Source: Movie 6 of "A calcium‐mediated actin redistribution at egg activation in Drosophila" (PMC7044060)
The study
The authors dissect mature Drosophila oocytes, activate them outside the body by adding a hypotonic buffer, and use live imaging, drugs, genetics and mechanical pressure to examine how intracellular calcium and the actin cytoskeleton relate to each other at egg activation.

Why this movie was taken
It is part of the basic description of activation in control eggs. One mature egg chamber, placed in halocarbon oil before activation buffer is added, co-expresses two germline-driven markers. Both panels show the same egg in greyscale: top, GCaMP3 (calcium sensor, brighter when calcium rises); bottom, F-Tractin.tdTomato (labels F-actin). Leica SP5 confocal, channels taken sequentially; each image is a projection about 40 µm deep. The movie covers about 16 min in 23 frames (about 40 s apart if evenly spaced; the paper gives about 30 s per stack). No clock, scale bar or pole labels are visible in the two frames checked. Bright material outside the egg, if seen, is ovarian tissue from dissection.

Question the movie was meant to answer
After activation buffer is added, does each signal change, and if so where, when and in what pattern?

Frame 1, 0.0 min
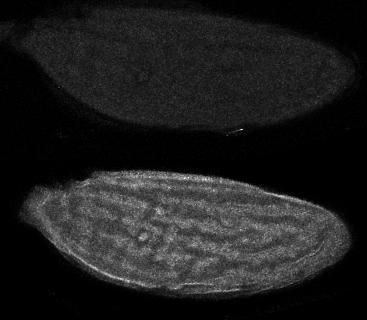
This is a mature *Drosophila* oocyte, one very large cell packed with yolk and enclosed by the vitelline membrane and chorion. From other work, it waits in metaphase I with its maternal mRNAs and proteins stored, and ovulation activates it without needing sperm. As the egg swells and is squeezed in the oviduct, mechanosensitive channels, notably Trpm, are thought to admit calcium. A wave then crosses the egg, usually from the posterior pole, with IP3-dependent release from internal stores supporting its spread. Hypotonic buffer mimics that swelling. The experiment asks whether calcium and the actin cortex both change, and in what order.

At present the oocyte looks quiescent. GCaMP3 is dim and nearly even from pole to pole, with no local rise, so calcium is at resting level. F-Tractin is already strong: F-actin forms a bright, uneven rim at the cortex, and long, mottled bands run lengthwise across the egg. Because the projection includes surface cortex, these bands probably reflect actin on a creased, not yet swollen surface, although actin between yolk granules could contribute. The tapered end with material projecting beyond it is probably anterior, where the dorsal appendages sit, which would make the rounder end posterior; this is still tentative.

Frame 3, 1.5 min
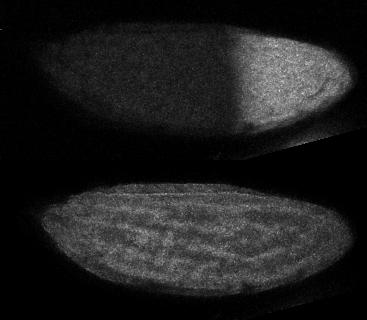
The oocyte has begun to activate: calcium rises first at the rounder pole, then spreads along the egg as a wave. GCaMP3 lights a cap at that pole by 0.7 min and more than a third of the egg's length by 1.5 min, while the rest stays at resting level. This supports calling that pole posterior. The front remains steep and runs almost straight across the egg, and calcium stays high behind it. If the egg is about 500 µm long, the front moves at roughly 2 µm/s. Simple diffusion would slow and blur over this distance, so calcium is probably triggering further release ahead of itself, consistent with IP3-dependent stores after channel entry at the pole.

F-actin shows no matching wave. The F-Tractin rim has dimmed and the bands have softened both ahead of and behind the calcium front, so swelling that smooths the surface, or a focus shift after buffer addition, is more likely than calcium-driven remodelling.

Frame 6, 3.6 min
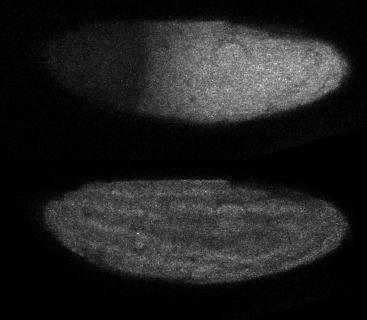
The calcium wave keeps advancing toward the probable anterior pole but is slowing. GCaMP3 now marks raised calcium in about two-thirds of the oocyte. If the egg is about 500 µm long, the front moved at roughly 1.6 µm/s at first, then at about 0.9 µm/s over the last two steps. The front is still sharp, so regenerative release remains likely, but the newly reached cytoplasm is dimmer than the posterior. Weaker store release per step, perhaps from fewer or less sensitive IP3 receptors, could explain both the slowing and the lower amplitude, although egg depth in the projection could also dim it. The posterior has not recovered, so calcium entry or release is outlasting clearance there.

F-actin has no step at the calcium boundary, but its two ends now behave differently. F-Tractin still fades by 10-15% in the middle and anterior, ahead of the front and just behind it. Resting GCaMP3 dims by a similar fraction ahead of the front, so a change in surface or focus probably explains much of that loss. At the posterior pole, where calcium has been high for over two minutes, the fade has stopped and the cortical rim brightens slightly. This may be the start of a delayed actin response.

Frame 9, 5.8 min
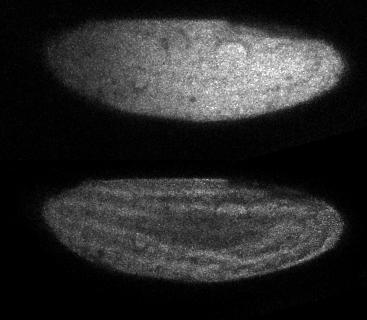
The calcium wave now crosses the whole oocyte. Its front moves at roughly 0.7-1.0 µm/s until 5.1 min if the egg is 500 µm long. By 5.8 min it is close to the anterior pole, having covered most of the remaining fifth at about 1.5-2 µm/s, though GCaMP3 there is still low. Anterior cytoplasm may have been close to threshold, or a second rise may have begun near that pole; 40 s sampling cannot separate these. Calcium also keeps climbing behind the front, including at the posterior, so continued entry or release still exceeds clearance. The dimness of newly reached cytoplasm was therefore at least partly a slow rise, though a posterior-high gradient remains.

An F-actin response is now under way at the posterior. F-Tractin brightens by about 20% in the posterior quarter, rim included, and by less than 10% at mid-egg, while the anterior hardly changes. This graded rise begins where calcium rose first and follows it by about 3 min, as expected if cortical F-actin assembles or reorganises downstream of calcium. A lens-shaped strip along the mid-egg is left out and dims, although GCaMP3 stays high there. The stack may contain little cortex at that strip, which would place the actin change in the cortex. Creasing or refocusing could still add to it.

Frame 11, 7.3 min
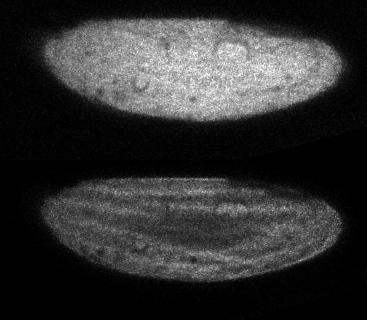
The oocyte has moved from a travelling calcium wave to raised calcium along its whole length, with the crest now at mid-egg. GCaMP3 roughly doubles across the anterior third between 5.8 and 7.3 min, without a sharp front, though the anterior end is still dimmer than mid-egg. The posterior peaked near 5.8 min and has begun to fall, by 5-10%, so the posterior-high gradient is gone. Continued entry or store release probably still outpaces clearance anteriorly, while in the posterior, activated first, removal by pumps such as SERCA has just overtaken release. Diffusion alone is too slow to even out calcium over this distance in 1.5 min.

The F-actin response is spreading forward in the calcium wave's wake. F-Tractin begins to fade at the posterior pole and its rim, holds in the posterior quarter, and rises by about 5% at mid-egg and anteriorly. The posterior fading is therefore probably the back of a moving actin change rather than a failed response. The steps are small and the leading edge is broad, and small round structures sharpen in both channels, so a shift in surface or focus may contribute.

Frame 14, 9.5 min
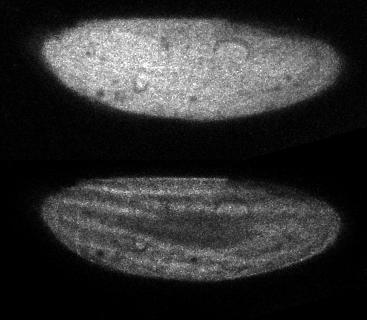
The oocyte's calcium gradient has reversed: the posterior is clearing while the anterior is still climbing to its peak. The GCaMP3 crest moves forward from mid-egg; by 9.5 min signal has risen by about a third in the anterior third since 7.3 min and fallen by about a quarter to a third in the posterior. The gradient is smooth, with no returning front. Recovery therefore begins where calcium first rose, as expected if each region runs a similar time course started by the wave's arrival. Pumps such as SERCA and PMCA probably now outpace entry and release posteriorly, perhaps because channels are closing or IP3 is falling.

F-actin is changing in the same posterior-to-anterior order, later and more gently. F-Tractin rises by about 10-15% in the anterior, where bands sharpen and brighten, is steady at mid-egg, and falls at the posterior pole and rim. The rise that began posteriorly minutes ago has thus travelled along the egg as a broad, graded wave. The bands keep their earlier positions, so actin seems to be changing along existing cortical ridges. Deeper creasing could add to this, but the egg's outline hardly changes and the mid-egg strip stays dim, which makes a general brightening or a tilt less likely.

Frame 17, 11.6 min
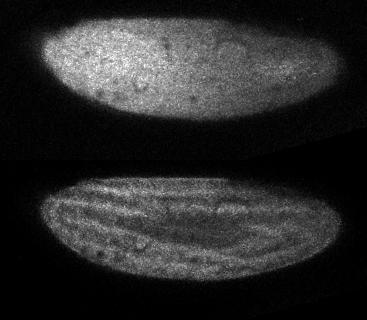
Calcium recovery is spreading from the posterior toward the anterior, so the oocyte is clearing calcium in the order it was raised. GCaMP3 dims through the posterior half and then mid-egg, where signal has fallen about 40% since 9.5 min, while the anterior 40% stays near its peak; bleaching should not spare that end. Cytoplasm is half recovered to a point just short of mid-egg. This supports each region running a similar time course: calcium peaks some 5-6 min after it arrives, when pumps overtake entry and release, and is half cleared after about 9-10 min. A grainy patch near the posterior midline falls more slowly than its surroundings and so begins to stand out. Slower local clearance could explain it, or sensor concentrated in a local structure; it is not yet a new calcium rise.

F-actin shows the same split. F-Tractin falls by about 15% in the posterior, holds at mid-egg and rises by a further 10% in the anterior, where the bands become brighter and slightly grainier. The crest of the actin wave has therefore reached the anterior, about two minutes behind the calcium peak there, while the posterior cortex is already past it. Bleaching or a general focus change would not move the two ends in opposite directions.

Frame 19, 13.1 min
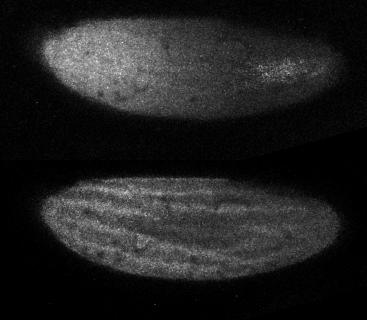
The oocyte is now clearing calcium along most of its length, and the anterior has begun to recover too. GCaMP3 falls fastest at mid-egg, by nearly half between 11.6 and 13.1 min; the anterior 40% dims by about a quarter but stays clearly higher. The half-recovered point moves forward from just short of mid-egg to about two-thirds of the way to the anterior pole, so recovery is still sweeping in the wave's direction. The steepest step in calcium, however, stays about 60% of the way along. Cytoplasm beyond it may form a domain that clears together, or may simply have been activated almost together.

The posterior midline patch becomes grainier and stands out more, because its surroundings fade to a low level while the patch itself dims only slightly. The nearby F-Tractin band softens at the same time, so actin structure does not readily explain it. Calcium entry or release may be lasting longer there, or sensor may be concentrated near the surface. It does not spread as a wave.

The F-actin decline now follows calcium recovery forward. F-Tractin falls by about 15% in the posterior and mid-egg but hardly at all in the anterior bands, which persist in place. Uniform bleaching or a whole-field focus change would not spare the anterior; a local change in surface shape could.

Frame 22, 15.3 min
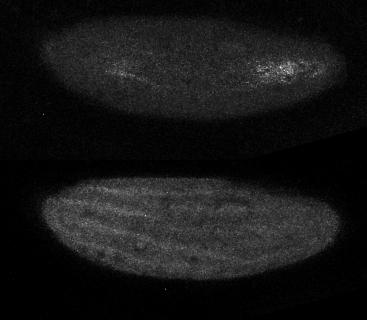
The oocyte has now cleared most of its calcium, the anterior last but quickly. The half-recovered point runs from two-thirds of the way along to near the anterior pole between 13.1 and 13.8 min, so the anterior third clears almost together; by 15.3 min GCaMP3 there nearly matches the dim mid-egg. So steep a drop suggests that entry and release shut down there while SERCA and PMCA kept clearing, with the late start reflecting the wave's late arrival.

Two local signals outlast this recovery. The posterior patch brightens by 10-25% in its grainy core while the cytoplasm around it stays at a low, constant level, so calcium is probably rising locally, by release or entry. A thin oblique streak emerges in the anterior half from 13.8 min, either a small local calcium rise or one unmasked by the fading bulk. The streak runs along an F-Tractin band, so a cortical fold may sustain local entry or simply concentrate sensor. Neither signal spreads.

F-actin in the anterior now passes its crest. F-Tractin's anterior bands soften and fade by about a quarter, while the posterior, already past its decline, loses less than 10%. The actin change has thus run its full course from posterior to anterior, rising and falling behind calcium. Bleaching would dim both ends alike, though surface smoothing may help soften the bands.

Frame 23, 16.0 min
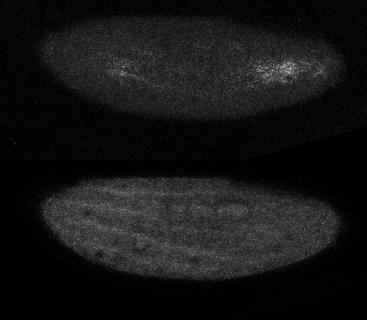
The oocyte is now back near low calcium over most of its length, and only local calcium signals remain. GCaMP3 barely changes in the bulk cytoplasm, so the fast anterior clearance has levelled off. The posterior patch persists with little net change. The anterior streak fades along its length, while its anterior end broadens into a small grainy patch like the posterior one. Both probably reflect local release or entry at the cortex nearest the objective, although sensor concentrated at the surface could contribute. Neither starts a second wave.

F-Tractin's anterior bands fade a little further while the rest of the egg no longer changes, so the actin wave is ending at the anterior. The signal is now about a third dimmer than at the start and more even, and the cortex that brightened has fallen nearly to the level of the mid-egg strip, which never joined the wave and has stayed steady since about 6 min. That steady strip argues against bleaching as the main cause of the late fade. Cortical F-actin has therefore probably been reorganised by a broad wave of brightening and fading that followed calcium from posterior to anterior. The order fits actin responding to calcium but does not prove it, and surface smoothing may account for part of the change.

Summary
Hypotonic buffer mimics the swelling that activates the *Drosophila* egg at ovulation. In other work, Trpm channels admit calcium and IP3-dependent stores carry the wave (PMC7252351). Here the oocyte began with low, even calcium and a strong, banded F-actin signal. GCaMP3 rose at the posterior pole by 0.7 min. A steep front reached about two-thirds of the egg by 3.6 min, slowing from about 2 to below 1 µm/s (for a 500 µm egg), then neared the anterior pole at 5.8 min. Calcium peaked at the posterior near 5.8 min and at the anterior near 10 min. Recovery swept the same way: half complete in the posterior by about 10 min, at mid-egg by 12 min and in the anterior by 14 min, as if each region ran a similar course of release, then clearance by pumps. Local calcium patches remained at 16.0 min.

F-Tractin first faded along most of the egg. A broad wave of brightening, about 20-40% above the low point, then ran from posterior (half-risen by 3.4-4 min, peak 6-7 min) to anterior (half-risen by 8.5 min, peak about 12 min). Fading followed in the same order, leaving a dimmer, more even signal. Cortical F-actin has probably been reorganised in the calcium wave's wake.

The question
Yes for both signals. GCaMP3 shows one posterior-to-anterior wave with a sharp front, then recovery in the same order. F-Tractin shows a posterior-to-anterior wave too, but with a graded edge. Its rise trails the calcium rise by about 2-4 min and its fall trails calcium recovery by about 1-2 min. Only the early F-Tractin fading (0-3.6 min) ignores the calcium boundary. GCaMP3 bleed-through is unlikely, since F-Tractin shows neither the 3.6 min front nor the 16.0 min patch, and two other eggs of the study, carrying F-Tractin alone or Lifeact, show a similar wave. Uniform bleaching or a whole-field focus change cannot brighten one end while dimming the other, and a mid-egg strip stays steady throughout. Changes in surface folding may contribute, and one egg cannot show that calcium causes the actin wave.

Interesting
1. Local calcium outlasts the wave: the posterior patch stands out as its surroundings clear (11.6-13.1 min), then brightens on its own (13.8-15.3 min), and a smaller anterior one appears later. Continued cortical entry or store release is possible. The persistence is clear; the cause is not. A brief local spot also appears after bulk clearance in an egg of the study treated with distilled water. Test: co-express a calcium-insensitive fluorophore, then remove external calcium or block Trpm or IP3 receptors after the wave.

2. The anterior third behaves almost as one unit. Calcium slows before reaching it (3.6 min), then fills it quickly (5.8-7.3 min); it clears within about a minute (13-14 min), and its F-Tractin rises nearly together (about 8.5 min). It may be a separate release domain, with different stores or IP3 receptors, or the wave may have met a second rise from that pole. Confidence is moderate. Test: compare several eggs, map receptors and ER, image faster, and start waves at the anterior by local pressure.

3. F-Tractin's rim and bands fade before the calcium front arrives, and resting GCaMP3 ahead of the front dims alongside them. Shared dimming points to a change in egg position or surface shape more than to loss of F-actin, although swelling may also loosen the cortex. Confidence is moderate. Test: image a membrane marker alongside F-Tractin, with and without calcium chelation.

